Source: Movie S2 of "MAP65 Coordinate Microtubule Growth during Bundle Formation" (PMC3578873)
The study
The authors rebuild microtubule bundles from purified proteins, without cells, using bovine brain tubulin and the Arabidopsis cross-linkers MAP65-1 or MAP65-4, and ask whether cross-linking affects microtubule dynamics. They combine this with a computer model.

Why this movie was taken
It shows the basic assay with MAP65-1. Short stabilised, biotinylated microtubule seeds (labelled with Alexa 568, red) are bundled by MAP65-1 and attached to a neutravidin-coated coverslip, then given free tubulin, GTP and MAP65-1 at about 32 °C. Imaging is by two-colour TIRF microscopy. Green is either fluorescent tubulin or GFP-MAP65-1; the caption does not say which. Two separate fields: left, 0.5 µM MAP65-1; right, 1.25 µM. The printed clock runs from 00:02 to 24:56 (apparently min:s), which makes movie frames about 6 s apart; the caption gives 0.5 fps. Scale bars 10 µm.

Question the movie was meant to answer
How do the length and the ends of microtubule bundles behave over time in the presence of MAP65-1, at each of the two concentrations?

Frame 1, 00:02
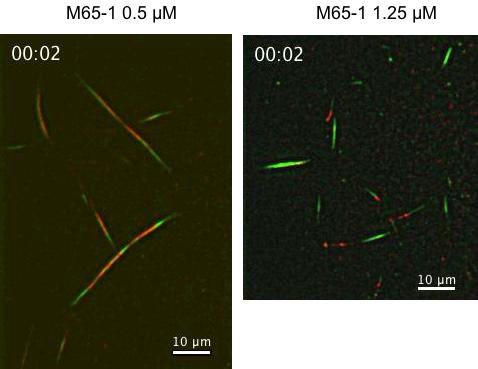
Each bundle here is a set of microtubules held side by side by MAP65-1, a dimer that in other work bridges neighbouring microtubules about 25-30 nm apart, preferentially antiparallel. The stabilised seeds cannot readily depolymerise, so they act as anchored templates: GTP-tubulin adds to their ends, and the new lattice hydrolyses its GTP and can switch to shrinkage (catastrophe) or back to growth (rescue). With no cell and no other regulators, any change in end behaviour must come from tubulin, MAP65-1 or the bundle's geometry. The experiment asks whether cross-linked neighbours still grow and shrink independently, and whether more MAP65-1 alters that.

Assembly has apparently begun by 00:02. At 0.5 µM, seed segments continue at both ends into seed-free stretches carrying the second label, and the two longest bundles already span roughly 35 µm. One has labelled lattice between two seed segments, so it probably contains several seeds joined end to end or overlapping. Extension at both ends fits antiparallel packing, but also plus- and minus-end growth. The faint, tapering tips suggest that microtubules end at different positions, or that free ends leave the TIRF field.

At 1.25 µM, structures are shorter, the largest about 12 µm, and several show little seed signal. They may be microtubules nucleated in solution, or seeds masked by the stronger label. One frame cannot show whether any end is growing or shrinking.

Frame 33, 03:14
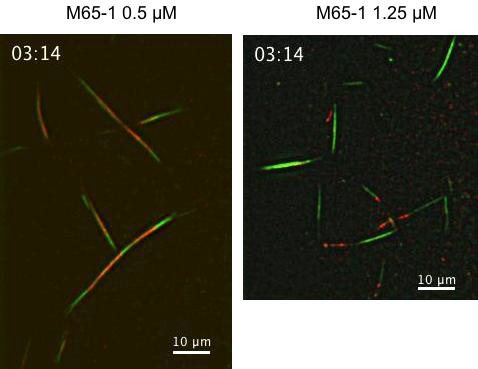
Bundles at both concentrations are mostly in net growth, with tubulin adding slowly at exposed ends while some tips switch independently to shrinkage. At 1.25 µM, the extension on one seed cluster gains about 6 µm in three minutes, roughly 2 µm/min, and reaches a neighbouring bundle. Several bundles carrying little seed signal also lengthen, most of them at both ends.

At 0.5 µM, one end of the long straight bundle keeps a faint leading tip until 01:50, then loses about 5-6 µm by 02:08, roughly 20 µm/min. Slow elongation followed by abrupt loss is the signature of catastrophe. Shrinkage stops short of the seed-rich region, leaving a brighter end that barely moves afterwards. Probably one leading microtubule depolymerised back to where its bundled neighbours end, or was rescued there. Meanwhile the curved bundle ends in two faint prongs; one fades by about 02:08 while the other keeps growing, so even microtubules leaving the same bundle end are not synchronised.

At 1.25 µM, the faint extension beside the upright bundle is lost around 02:20-02:38. Bundles are trimmed too: the topmost one loses about 2 µm at one end near 02:44, and the long bundle below the seed cluster loses about 2-3 µm at one end by 03:14. Catastrophe there is therefore not limited to unbundled microtubules.

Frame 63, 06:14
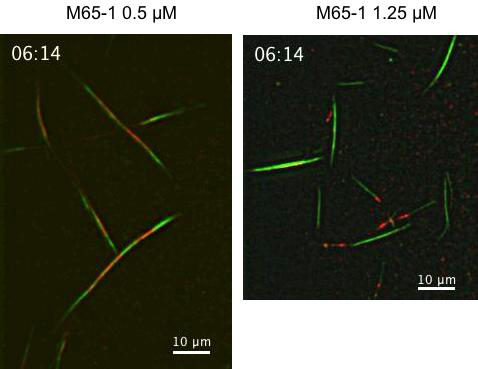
Dynamic instability persists at both MAP65-1 concentrations, but catastrophes mainly trim leading tips while the bundles keep lengthening. At 0.5 µM, the curved bundle's faint tip holds until about 04:20, then loses roughly 6 µm by 04:56. Shrinkage again stops where the brighter body begins, and only a short tip has regrown by 06:14. Meanwhile its opposite end gains a faint tip, and the short bundle above extends a new faint tip, so individual ends still switch independently.

At 1.25 µM, the seed cluster's extension loses 6-7 µm between 03:14 and 03:32, just after reaching its neighbour, then regrows from the remaining lattice: a net rescue or restart. Contact may have favoured catastrophe, or the timing may be chance. Catastrophe is not confined to such sparse extensions. The brightest bundle grows a tip to its perpendicular neighbour, then loses about 3 µm around 05:14-05:26 while its other end keeps extending, and the topmost bundle and the short bundle at the top of the upright one each lose about 2 µm at one end soon after 04:00.

Most other ends advance at about 1-1.5 µm/min. Probably, lagging microtubules or MAP65-1-stabilised lattice halt shrinkage; fluorescence alone cannot separate these.

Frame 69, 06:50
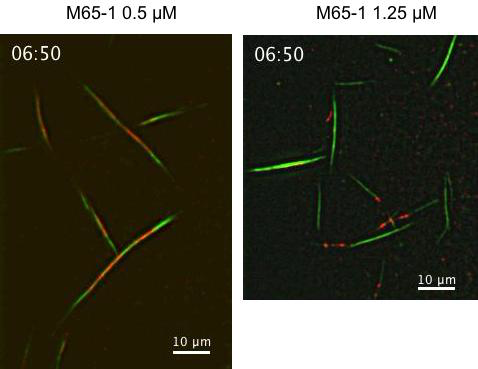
Slow net assembly continues at both MAP65-1 concentrations, with little sign of large catastrophes in these 36 s. At 1.25 µM, the bundle whose tip was trimmed earlier has resumed growth, regaining about 1 µm toward its perpendicular neighbour. That neighbour extends by roughly 1-2 µm at each end, and the short bundle above it also lengthens at both ends. These rates, mostly about 1.5-3 µm/min, suggest that cross-linked microtubules still exchange tubulin freely at their exposed ends.

One thick bundle behaves differently: its faint tip recedes by about 2 µm, mainly after 06:26, while its bright body stays intact. This is probably another leading microtubule shrinking back to lagging neighbours, although a tip lifting out of the TIRF field would look similar.

At 0.5 µM, bundle bodies are essentially stable, and one end of the long straight bundle creeps outward slightly. Its opposite faint tip varies with overall image contrast, so its fading is not reliable evidence of depolymerisation.

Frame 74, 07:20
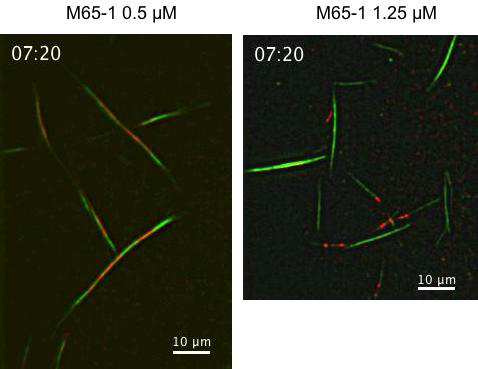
Exposed microtubule ends continue slow net assembly, and no large catastrophe is evident at either MAP65-1 concentration in these 30 s. At 1.25 µM, the thick bundle at the upper edge, whose faint tip was trimmed just before, puts out a tip of about 1 µm again, so its body survived the loss and still carries ends able to grow. The long upright bundle and one end of the forked bundle add about 1 µm each.

At 0.5 µM, a very faint filament links two seed-containing bundles across a gap of about 10 µm. It was already detectable at 06:26, before the image darkened, so changing contrast hid it around 06:32-06:50. Before about 06:00 the gap shows no continuous signal, even when the background is bright, so the filament probably grew across it during the preceding minutes. Its dimness suggests one or a few microtubules, perhaps leading ones that have outgrown their bundled neighbours. Whether MAP65-1 cross-links it to both bundles is unresolved, but faint tips evidently underestimate how far microtubules reach.

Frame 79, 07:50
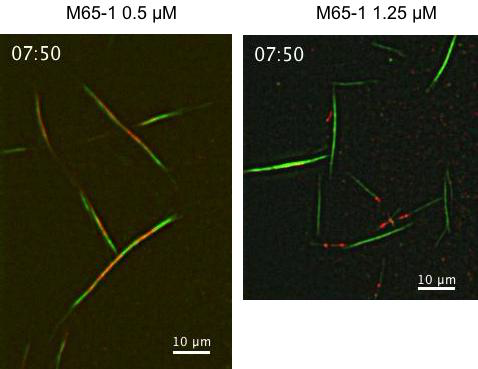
Exposed ends at 1.25 µM keep adding tubulin slowly, and no bundle is visibly shortened by a large catastrophe at either MAP65-1 concentration. The brightest bundle extends by about 1 µm and now nearly touches its perpendicular neighbour, so it has probably recovered most of the roughly 3 µm lost earlier. The bundle at the top of the upright one adds about 1 µm at its free end, and the short upright bundle gains 1-1.5 µm at its upper end, so growth is about 2-3 µm/min. The topmost bundle also grows at its tip, yet a stretch of its body dims by roughly a fifth near 07:44. Probably one microtubule there shrank alongside neighbours that kept growing, a switch that end position alone would miss. The near-perpendicular bundles meet without visibly realigning. In plant cells, microtubules that meet below about 40° tend to co-align, whereas steeper encounters end in crossover or catastrophe [PMC7290007], so this geometry and the surface anchoring would disfavour bundling here.

At 0.5 µM, the bright, seed-containing bodies barely change. Two faint upper tips look shorter at 07:50, but they fade and return with image contrast, so shrinkage is not established. The dim linking filament persists, arguing that at least part of it is real polymer.

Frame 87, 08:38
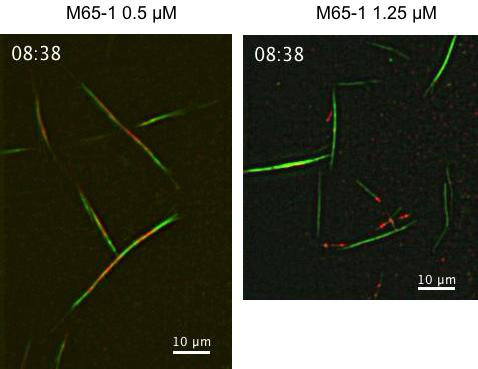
Catastrophe has returned at 1.25 µM, striking both the faint extensions on exposed seeds and the tips of some bundles. The seed cluster's extension, which spanned about 10 µm to the forked bundle, is still nearly full length at 08:08, roughly halved by 08:14-08:20 and essentially gone by 08:32, leaving only stabilised seed. A loss of about 25 µm/min is some ten times faster than growth and probably reflects one or a few poorly cross-linked microtubules. Touching its neighbour did not protect it, as at its previous loss: contact at a point gives MAP65-1 little parallel overlap to bridge.

A second seed's extension loses 2-3 µm by 08:08 but then stops partway along its dynamic lattice, indicating rescue or a lagging neighbour. A third, lower down, loses about 3 µm by 08:26. The upright bundle's lower tip also retreats about 2-3 µm from 08:26, and the short bundle capping it withdraws about 2 µm at one end by 08:14, so bundling does not prevent catastrophe, but both losses stop within the bundle. Other bundle ends keep growing, so shrinkage and growth coexist in the same solution.

At 0.5 µM, bundle bodies persist and the short bundle's faint tip advances about 1 µm. Other faint tips still vary with contrast.

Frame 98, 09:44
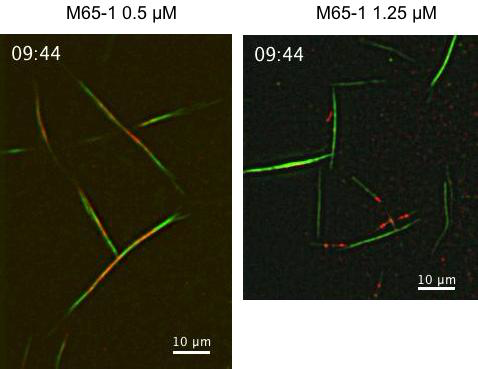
Slow growth dominates at both MAP65-1 concentrations, and tubulin is being added again to lattice and seeds that were recently stripped at 1.25 µM. The trimmed second seed's extension lengthens by about 1.5 µm, so its earlier stop was probably a true rescue, although a lagging neighbour growing on would look the same. The cluster that lost its long extension now carries a short, faint stub, consistent with renewed assembly from the seed. A separate seed pair puts out a thin extension of about 3 µm, clearest by 09:44. The topmost bundle extends faint tips by about 2-3 µm at both ends, its thin leading microtubules running well ahead of the brighter body, and the one capping the upright bundle gains about 1-1.5 µm at each end. The upright bundle's lower tip finishes shrinking by about 08:50.

At 0.5 µM, the long straight bundle's lower tip advances nearly 2 µm, and the curved bundle's upper end adds 2-3 µm of faint, slightly splayed tip. Probably individual microtubules there outgrow their neighbours before MAP65-1 bridges them. Bundle bodies hold, and no new large catastrophe is clear.

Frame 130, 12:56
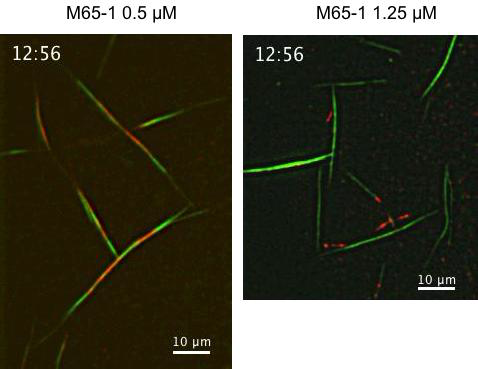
Bundles at both MAP65-1 concentrations are still in sustained net growth, while sparse tips repeatedly undergo catastrophe. At 1.25 µM, the forked bundle gains about 5 µm or more at each end over 3.2 min, roughly 1.5-2 µm/min. The bundle capping the upright one grows about 5 µm past it, so a steep crossing neither blocks growth nor forces bundling. On the bundle at the upper edge, the bright body and faint tip both advance about 4 µm. Probably lagging microtubules grow along the leaders and are bridged by MAP65-1, which would also leave more lattice able to limit later shrinkage.

In the same solution, the topmost bundle suffers the largest loss: its long faint tip retreats about 7 µm between 11:32 and 12:08, roughly 12 µm/min, back to the brighter body. Its other faint tip then also shortens, ending near 13:00. The seed cluster's stub regrows to about 4 µm and vanishes abruptly near 11:44, and the thin extension from the seed pair disappears after 11:50. Most of these losses are on thin, dim extensions.

At 0.5 µM, the curved bundle's upper end extends as two splayed tips, supporting separate microtubule growth beyond the cross-linked region. The straight bundle's lower tip adds 4-5 µm and now meets them.

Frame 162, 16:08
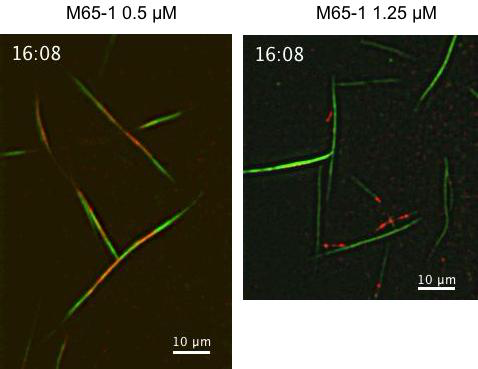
Catastrophes now trim leading microtubules at both MAP65-1 concentrations, while thicker bundle regions persist and often lengthen. At 0.5 µM, the straight bundle's thin lower tip still spans the gap at 13:26, but most of it, at least 6 µm, is lost by 13:44; a fainter remnant fades by about 14:44. Its brighter body nevertheless ends about 2 µm farther out by 16:08, consistent with lagging microtubules growing on. The short bundle's faint tip loses about 9 µm between 13:50 and 14:14, also back to the bright body. The curved bundle's two splayed tips become one after about 14:00; MAP65-1 may have zippered them together, or one may have depolymerised.

At 1.25 µM, the bundle capping the upright one loses about 5 µm by 14:02, stopping near their crossing while its opposite end gains about 3 µm. The crossing may halt shrinkage, or stable lattice may lie there by chance. The long bundle below the seed cluster loses about 6 µm at one end between 14:26 and 14:44, roughly 20 µm/min, but extends at the other. The isolated seed's extension loses 2-3 µm near 13:30. The topmost bundle regrows about 3-5 µm, confirming its earlier loss was recoverable.

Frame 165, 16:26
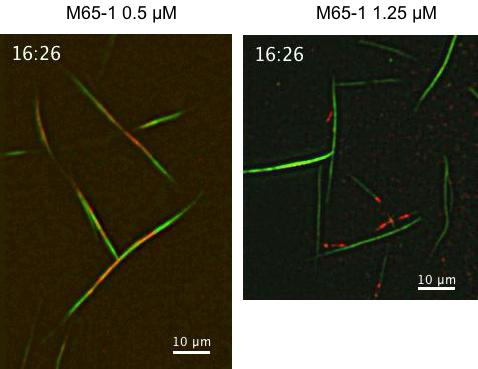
Little changes in these 18 s: the cross-linked bundles are in a quiet phase, with no clear catastrophe at either MAP65-1 concentration. At 1.25 µM, the topmost bundle is still recovering from its earlier loss, extending by roughly 1 µm, while the right-hand curved bundle and the extension on the isolated seed gain less than 1 µm at their ends. Such steps are barely resolvable over so short a time, but they fit the slow tubulin addition of 1-3 µm/min seen before, and a pause cannot be excluded.

At 0.5 µM, the bodies and seed segments hold their positions. The dim filament between two seed-containing bundles is detectable again at 16:26 as background contrast rises, along with a fainter tip on the straight bundle's upper end. Neither is evidence of sudden growth. The filament has probably survived since about 07:00, although it could have been lost and regrown along the same line while too dim to follow.

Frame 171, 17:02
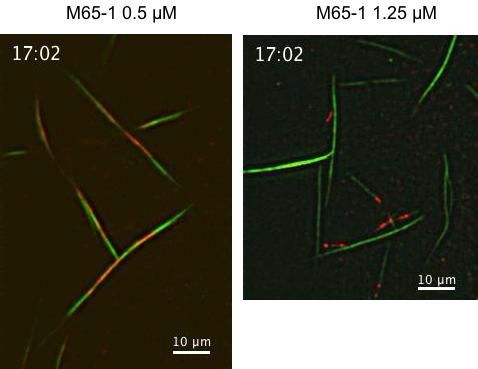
Slow tubulin addition resumes at most exposed ends at both MAP65-1 concentrations, while one leading tip at 0.5 µM probably undergoes catastrophe. The curved bundle's faint upper tip holds through 16:32, then retreats about 4 µm by 16:44 and stays near the end of the brighter body. The image contrast falls at the same time and may exaggerate the loss. Yet the straight bundle's lower end advances 1-2 µm and the short bundle gains about 2 µm of faint tip despite the dimming, so dimming alone is an unlikely explanation. Lagging neighbours or locally stable lattice could have stopped the shrinkage.

At 1.25 µM, the topmost bundle gains about 2 µm, further recovering its earlier loss. The lowest seed's extension lengthens by about 2 µm, and the upright, forked and right-hand curved bundles each add about 1 µm at an end. The capping bundle grows at its free end, but its opposite end withdraws about 1 µm from the upright bundle, so their contact is evidently not a firm MAP65-1 attachment.

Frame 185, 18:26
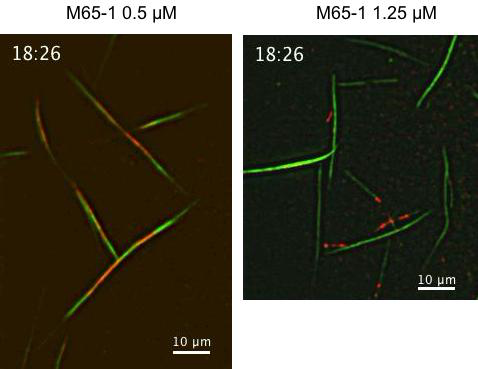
Catastrophe and growth now occur at opposite ends of the same bundles at 1.25 µM, so the cross-linked microtubules still respond locally. The upright bundle's thin lower end undergoes the largest loss, about 7 µm between 17:38 and 18:02, roughly 17 µm/min, while its upper end keeps growing. The capping bundle's free end grows until 17:56, then drops about 4 µm by 18:14, at least 13 µm/min; the lost stretch was less than half as bright as the body, so probably a leading microtubule shrank back to its neighbours. The long bundle below the seed cluster loses about 2 µm at one end by 17:20 and dims further back, yet its other end advances about 2 µm. All three losses stop within a surviving bundle, again suggesting lagging neighbours or rescue. Meanwhile the topmost bundle gains about 4 and 2 µm at its ends.

The brightest bundle extends about 2 µm at the upright one, its tip bending along it. MAP65-1 may be starting to bridge them, or the tip may simply be deflected.

At 0.5 µM, three ends advance about 2 µm without clear catastrophe, though rising background exaggerates the faintest tips.

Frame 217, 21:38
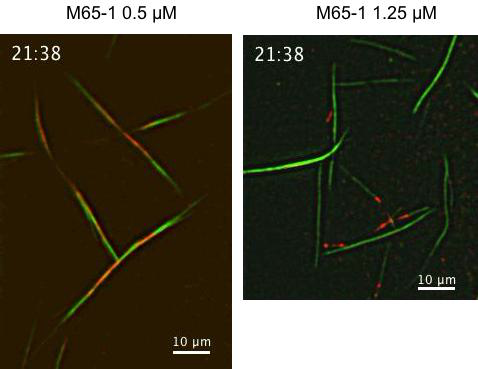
Local growth and shrinkage continue at both MAP65-1 concentrations, and steep crossings neither stop growth nor capture it. At 1.25 µM, the brightest bundle pushes about 5 µm past the upright one and diverges from it, roughly 1.5 µm/min. This argues against the bridging suggested at 18:26; the tip was probably just crossing. The capping bundle regains 4-5 µm, recovering its recent loss, and its other end again reaches the upright bundle.

Catastrophes mostly remove thin ends. The topmost bundle loses about 6 µm at one end by 18:56 and about 4 µm at the other near 19:50-20:02, then regrows at both. The lowest seed's extension loses 4-5 µm just after 18:50. The isolated seed's extension halves in brightness over its outer part at 21:02-21:14 but keeps a fainter tip, so probably one of two bundled microtubules shrank while the other stayed. The long bundle below the seed cluster reaches its right-hand neighbour, but retreats 3-4 µm at about 20:20, so contact again gave no protection. A seed extension above it now converges at a shallow angle, a geometry that could allow MAP65-1 to zipper them.

At 0.5 µM, the short bundle's faint tip gains about 6 µm. The filament linking two seed-containing bundles brightens by about half, so microtubules are probably being added alongside it. The straight bundle's lower tip retreats about 2 µm by 20:32, leaving its body intact.

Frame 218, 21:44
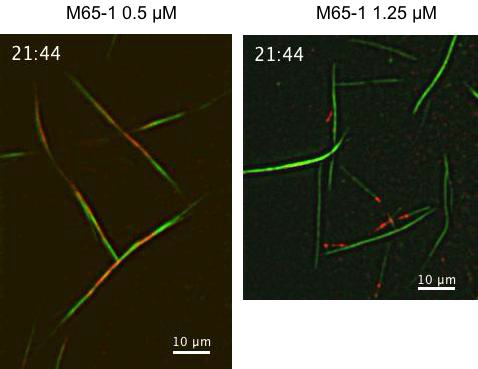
At 1.25 µM, the bundle capping the upright one probably undergoes another catastrophe at its free end. It loses roughly 2.5 µm in a single 6 s step, about 25 µm/min, some ten times faster than the growth that had just rebuilt this end. Its other end still meets the upright bundle. This end has now gone through shrinkage (by 18:14), regrowth and shrinkage again, so recovery did not leave a permanently protected tip. The lost stretch was less than half as bright as the body behind it, so it was probably a single leading microtubule, or very few, with little or no MAP65-1 cross-linking to hold it. Whether shrinkage has stopped cannot be judged from one step.

The other 1.25 µM ends show no clear change, so the loss is local and not a response to a shared drop in tubulin. At 0.5 µM, bundle bodies hold and the slight fading of thin tips follows dimming of the whole image, so it is not evidence of depolymerisation.

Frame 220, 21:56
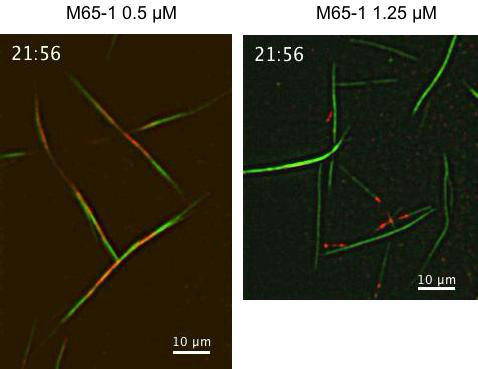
At 1.25 µM, the capping bundle's visible free end stops retreating, but a microtubule inside it is still shrinking. This end loses roughly another 1.5-2 µm by 21:50, about 15-20 µm/min, then barely moves by 21:56. Together with the previous step, about 4 µm has been stripped, but some 16 µm of bundle remains, still meeting the upright bundle.

The continued retreat confirms real depolymerisation. The end comes to rest where the dim tip met the brighter body, and the body just behind it then dims by about 40% between 21:44 and 21:56, a drop about equal to the signal of the lost tip. The leading microtubule therefore probably shrank back past the ends of its neighbours and on into the bundle, while those shorter, cross-linked neighbours persist and now mark the visible end. This favours a lagging neighbour over a rescue exactly at that point. MAP65-1 bridges could slow or stop the shrinkage farther in, but nothing here reports them directly.

No other 1.25 µM end changes clearly. At 0.5 µM, seed-containing bodies hold, and the curved bundle's upper tip may gain about 1 µm, though rising background could merely reveal polymer already there.

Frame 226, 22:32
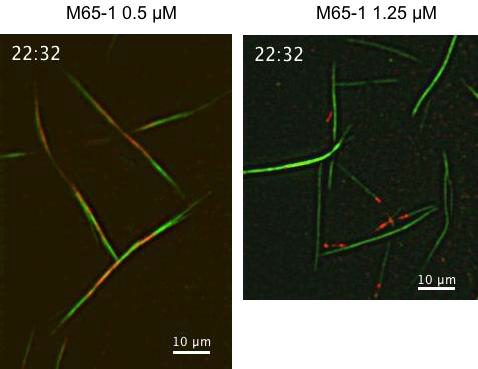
Slow net assembly again dominates in these 36 s, with no new large catastrophe at either MAP65-1 concentration. At 1.25 µM, the capping bundle's free end stays put or gains less than 0.5 µm. The dimmed stretch behind this end is faintest at about 22:02 and then recovers slightly, so the hidden shrinkage has stopped about 2 µm inside the bundle, where cross-linked neighbours lie alongside. Probably it was rescued there and has begun to regrow. Meanwhile, the long bundle below the seed cluster and the topmost bundle each add about 0.5-1 µm at both ends. The isolated seed's thin extension gains about 1 µm toward the upright bundle, so free tubulin is not limiting.

At 0.5 µM, the straight bundle lengthens by 1-2 µm at both ends, its lower tip again approaching the curved bundle. The curved bundle's bright lower body advances about 2 µm along its faint leading tip, probably lagging microtubules catching up and being bridged by MAP65-1. Fading of that tip's outermost part is within contrast changes, so shrinkage there is not established. The filament joining two seed-containing bundles continues to brighten.

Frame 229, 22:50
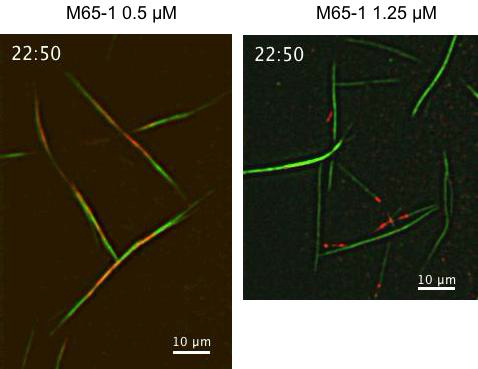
Cross-linked microtubules stay in slow assembly or pause at both MAP65-1 concentrations, with no clear catastrophe in these 18 s. At 1.25 µM, the upright bundle's lower end and the topmost bundle's left end each gain about 0.5 µm. The capping bundle's free end advances by no more than about 0.3 µm, so it has held for nearly a minute since its loss. The microtubules marking this end are thus stable but not clearly growing.

The brightest bundle's strongly labelled body moves up to 1 µm past the upright one, while its thin leading tip fades. Lagging microtubules may be catching up along that tip, but the tip's own shortening is not established.

At 0.5 µM, the straight bundle's lower tip and the curved bundle's upper tip may each gain 0.5-1 µm. Background also rises at 22:50, so some of this gain may be polymer already present. Seed-containing bodies persist, and so does the filament linking two of them, which is now clearly brighter than when it first spanned the gap.

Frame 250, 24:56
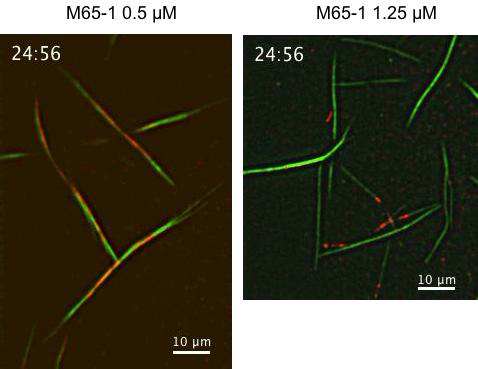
At the end of the movie, dynamic instability is still active at both MAP65-1 concentrations: thin leading ends can be lost while bundles persist and lengthen. At 0.5 µM, the straight bundle's lower tip reaches toward the curved bundle until 23:20, then most of its signal, about 5 µm long, is lost by 23:38, at least 15 µm/min and probably by catastrophe; a fainter remnant is gone by about 24:08. Neighbouring thin tips remain visible, so dimming is an unlikely cause. The brighter body holds, while the curved bundle's upper end gains about 3 µm as splayed tips, again suggesting separately growing microtubules. The filament linking two seed-containing bundles keeps brightening, to about four times its early signal, so a single thin connection has probably become a multi-microtubule bundle.

At 1.25 µM, catastrophes also continue. The isolated seed's thin extension drops 2-3 µm near 23:26, and the seed cluster's extension, which has met the long bundle at a shallow angle, loses most of its outer 3-4 µm of signal from about 23:50 to 24:30, though a faint strand remains. Meanwhile the bundle at the upper edge grows about 3 µm, and the capping bundle's free end gains about 2 µm as the stretch behind it returns to its earlier brightness, so its loss was recoverable. The brightest bundle's strong body advances about 3 µm along its former faint tip, strengthening the case for lagging microtubules catching up and probably being bridged by MAP65-1. Cross-linking here permits growth and limits visible losses mostly to leading ends, but separate fields cannot establish a concentration effect.

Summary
MAP65-1 holds microtubules side by side while tubulin adds to their exposed ends; each microtubule can still switch to shrinkage. At 0.5 µM, seed-containing bundles already span about 35 µm at 00:02. They lengthen more modestly than the initially short 1.25 µM structures, where the upright bundle grows from about 8 µm to about 36 µm by 24:56. Growth is mostly 1-3 µm/min. A faint filament that bridges two 0.5 µM bundles by about 06:26 becomes roughly four times brighter by the end, probably as microtubules accumulate along it.

Catastrophes interrupt growth at single ends throughout, at about 10-25 µm/min. At 0.5 µM, the straight bundle loses 5-6 µm at 01:50-02:08, at least 6 µm at 13:26-13:44 and about 5 µm at 23:20-23:38, while its body survives. At 1.25 µM, a seed cluster's 10 µm extension vanishes at 08:08-08:32, the topmost bundle loses about 7 µm at 11:32-12:08 and the upright bundle about 7 µm at 17:38-18:02. The capping bundle loses about 4 µm at 21:38-21:50; its visible end stops where dim tip meets brighter body, and the body behind it then dims and later recovers. That fits a leading microtubule shrinking back past lagging neighbours, stopping inside the bundle and regrowing. Lagging microtubules also seem to catch up along leaders elsewhere, and MAP65-1 probably bridges them.

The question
Partly answered. Bundles show net lengthening at both concentrations (00:02 against 24:56), but their ends remain dynamic: slow growth, abrupt partial loss and regrowth, with different ends, and probably different microtubules within one bundle, switching independently. Losses mostly trim thin tips and bodies persist (02:08, 13:44, 14:14 and 23:38 at 0.5 µM; 12:08, 14:44, 18:02 and 21:50 at 1.25 µM). The complete loss at 08:08-08:32 is on a sparse seed extension.

This movie alone cannot show that MAP65-1 causes this persistence, because it has no MAP65-1-free field. In the companion movie without MAP65, one microtubule loses an extension of more than 20 µm back to its seed within about a minute, which fits a protective role of bundling, but single examples are not a rate comparison. In other work, MAP65-1 does not promote polymerisation but slows depolymerisation [PMC7290007]. A concentration effect is also unresolved: there is one field each, with different starting bundles and image contrast. Individual microtubules and their polarity are not resolved, and the second label's identity is unstated.

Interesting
1. Where a bundle's visible end stops is not always where the shrinking microtubule stops. At 1.25 µM, the capping bundle (21:44-22:02) dims behind its new end by about as much as the lost tip's signal, and the topmost bundle dims internally at 07:44 while its tip grows. A shrinking microtubule hidden beside its neighbours is likely; exchange of label is a less likely alternative. Calibrating brightness to microtubule number, or labelling single microtubules in a bundle, would test where rescue really occurs.

2. Bundles crossing steeply at 1.25 µM do not coalesce: the brightest one bends at the upright bundle, then diverges (21:38, 24:56). Three losses also follow contact with a neighbour (03:14, 08:08 and about 20:20). In plant cells, encounters above about 40° end in crossover or catastrophe and shallower ones in bundling [PMC7290007]. A similar angle rule here is plausible but not demonstrated; even the shallow meeting of a seed extension with the long bundle is followed by partial loss (after 23:50). Many encounters, scored by angle with and without MAP65-1, would test it.

3. Some 1.25 µM seeds stay nearly bare for most of the movie, such as the seed pair, which carries only a brief thin extension (about 09:44-11:50), while nearby bundles grow. This argues against global tubulin depletion. Possible causes are inefficient nucleation, blocked or damaged seed ends, or frequent catastrophe of unbundled extensions; I am unsure which. Tracking many seeds across tubulin and MAP65-1 concentrations, with polarity marks, could separate them.

